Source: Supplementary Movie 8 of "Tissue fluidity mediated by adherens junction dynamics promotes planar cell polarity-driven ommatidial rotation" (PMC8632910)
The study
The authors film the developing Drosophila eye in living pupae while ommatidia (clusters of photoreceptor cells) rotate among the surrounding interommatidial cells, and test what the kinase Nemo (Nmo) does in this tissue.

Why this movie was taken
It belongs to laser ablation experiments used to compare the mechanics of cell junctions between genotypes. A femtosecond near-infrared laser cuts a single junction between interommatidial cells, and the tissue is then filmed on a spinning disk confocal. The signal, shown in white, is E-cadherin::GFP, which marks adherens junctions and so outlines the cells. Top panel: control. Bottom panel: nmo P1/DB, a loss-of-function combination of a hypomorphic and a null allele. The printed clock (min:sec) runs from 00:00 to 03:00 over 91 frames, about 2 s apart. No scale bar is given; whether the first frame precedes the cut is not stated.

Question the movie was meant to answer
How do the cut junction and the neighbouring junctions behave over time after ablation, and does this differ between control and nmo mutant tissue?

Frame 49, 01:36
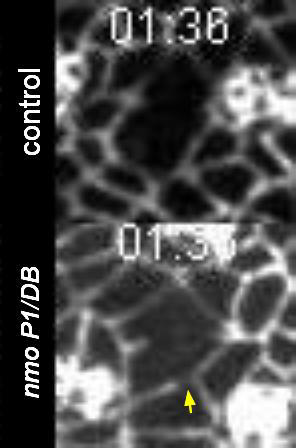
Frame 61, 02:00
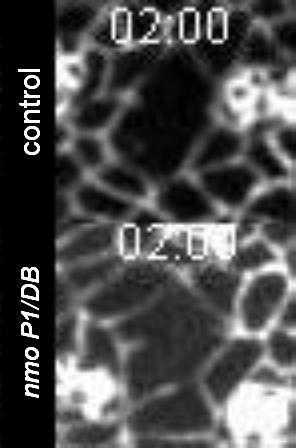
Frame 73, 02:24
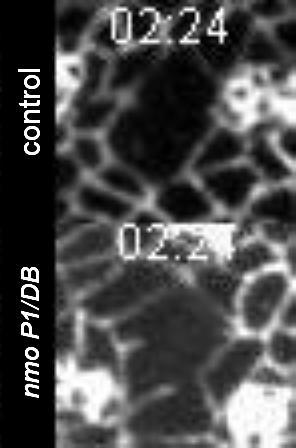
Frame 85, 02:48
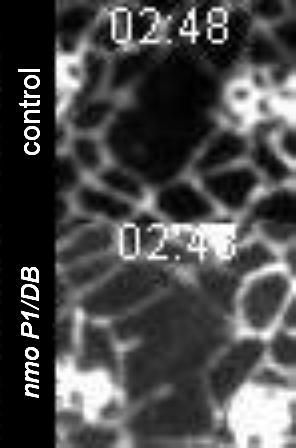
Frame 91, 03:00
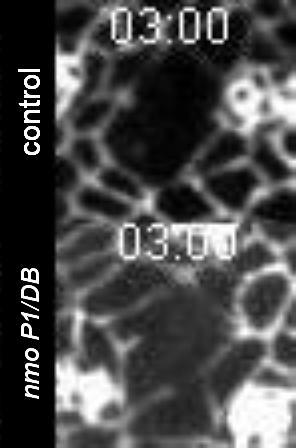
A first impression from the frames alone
A possible further detachment: another nmo border fades where it should join its vertex. Seen: early on this border runs into the bright upper vertex. From about 01:42 its last part near the vertex becomes faint, and by 02:54-03:00 the visible line seems to end short of the vertex while its other end stays distinct. The notes discuss the opposite upper contact, not this end. Inference: if real, loss of adhesion beside vertices recurs around the same perimeter, which would favour a vertex-specific weakness over one random break. Bleaching or tilt out of focus could look the same.

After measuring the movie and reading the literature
A neighbouring cell border's end dims after cutting
After one cell border was cut in nemo-mutant fly eye tissue, the end of one uncut neighbouring border dimmed as another uncut border broke, but the film cannot show whether it came apart, and borders around the control cut dimmed too.

Three tests the claim needs could not be met: a z-stack or membrane marker does not exist here, retraction of the border's end could not be tracked reliably, and there is no second nmo ablation movie. One test went against specificity: in the control panel, an upper-left border of the opening also faded, from 33 to 4 levels, although its vertex sits at the clock edge.

When one junction is cut in nmo mutant eye tissue, two cells merge visually into one dark opening. The authors mark one uncut border, at the lower side, that breaks at about 1:30. The first reader suspected a second break at the top, where the upper-left border meets a bright vertex.

In this one border the dimming is real and local. Ridge strength at its vertex end fell from 20 to 6, mostly between frames 38 and 53, while its middle stayed flat after the cut and four regions elsewhere kept 88-130%. Uniform bleaching or defocus cannot explain that. The fall overlaps the marked rupture and a shift of the vertex by about 10 pixels.

Detachment is unresolved. The weakest point settled at 18-20 levels from frame 54 onward, whereas the marked break reached zero on the same measure. That looks like a surviving link, but the bright vertex's halo supplies roughly 5-11 levels at that distance in most directions, and blur from the stub adds more. In the last frames the halo is smaller and 20 levels remain, which favours some connection. Straight profiles, by contrast, read near zero there. Nothing worsened after about 02:00, contrary to the first description.

Vertex weakness cannot be judged. Of three uncut nmo borders measured, one is completely lost, one dims at its vertex end and one, the upper right, fades to 8 levels and is weakest in its middle. Sharpness drops around the upper opening and bottom only. Stretching or local focus loss as the vertex slides away is my leading explanation; a true separation hidden by blur is the main rival.

The paper already says uncut neighbours snap, and Supplementary Fig. 8 shows two ruptures around another nmo opening. This border is unmarked in Fig. 6c, where it is also faint. The gain-of-function movie recloses without such loss. Vertex gaps in E-cadherin are known in other fly tissue. At best this is one more, weaker instance of reported spreading.

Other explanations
1. True second detachment, bridged by blur (about 30%). For: loss at the vertex end only; overlaps the marked rupture; the halo of A plus stub blur could supply most of the remaining 18-20 levels in frames 54-85. Against: in frames 86-91 the halo is only 3.5-9 while 20 levels remain at a point 22 px from A, close to the stub end; the plateau; no retraction of LA's end was demonstrated (tip tracking too noisy).

2. Compression speckle under the burned-in clock (about 10%). For: it lies beside this vertex. Against: Fig. 6c lacks that clock and shows LA fainter towards the vertex, though a time box covers part.

3. Uniform bleaching or whole-field defocus (about 5%). Against: distant regions keep 88-130% of ridge strength while LA's end keeps 30%.

4. Vertex-specific weakness (the first reader's inference): untested. Of 3 uncut nmo borders measured, 1 is completely lost (the marked one), 1 dims at its vertex end (LA) and 1 is weakest in mid-border (AR). One cut cannot separate this from chance.

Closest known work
Nearest: PMC8632910 (source, passages and figures opened): same tissue, genotype and cut type; reports neighbour rupture and its spreading. Left as new: only that one further, unmarked border dims at its vertex end in this cut.
PMC11888364 (opened): E-cadherin gaps at 3- and 4-cell junctions rise in Fimbrin-mutant embryos under tension; not cut-triggered, not Nemo or eye.
PMC6894751 (opened): apical tears at vertices in sidekick-mutant embryos, first seen as a local E-cadherin drop; one gap was already closed 1 µm below, which shows why z is needed.
PMC11525174 (opened): stretched MDCK monolayers crack along junctions, with E-cadherin lost after rupture; different system, no laser cut.

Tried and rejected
Straight-chord profiles gave 0-2 levels near the vertex in frames 56-85, which favours a gap, but the chord misses a bowed border. Unrestricted path tracing left the border. Column-wise tip tracking was unstable and dipped before the cut, so the recoil test failed. Fixed-band distant references and fixed control lines failed; motion-tolerant versions replaced them. Control upper-right values jump (7 to 26) because its vertex lies at the clock edge, so they are not used; the control upper-left border shares that vertex and is weak evidence. I had first treated the leftover 18-20 levels as a surviving link; the halo test weakened that, and I withdrew it.

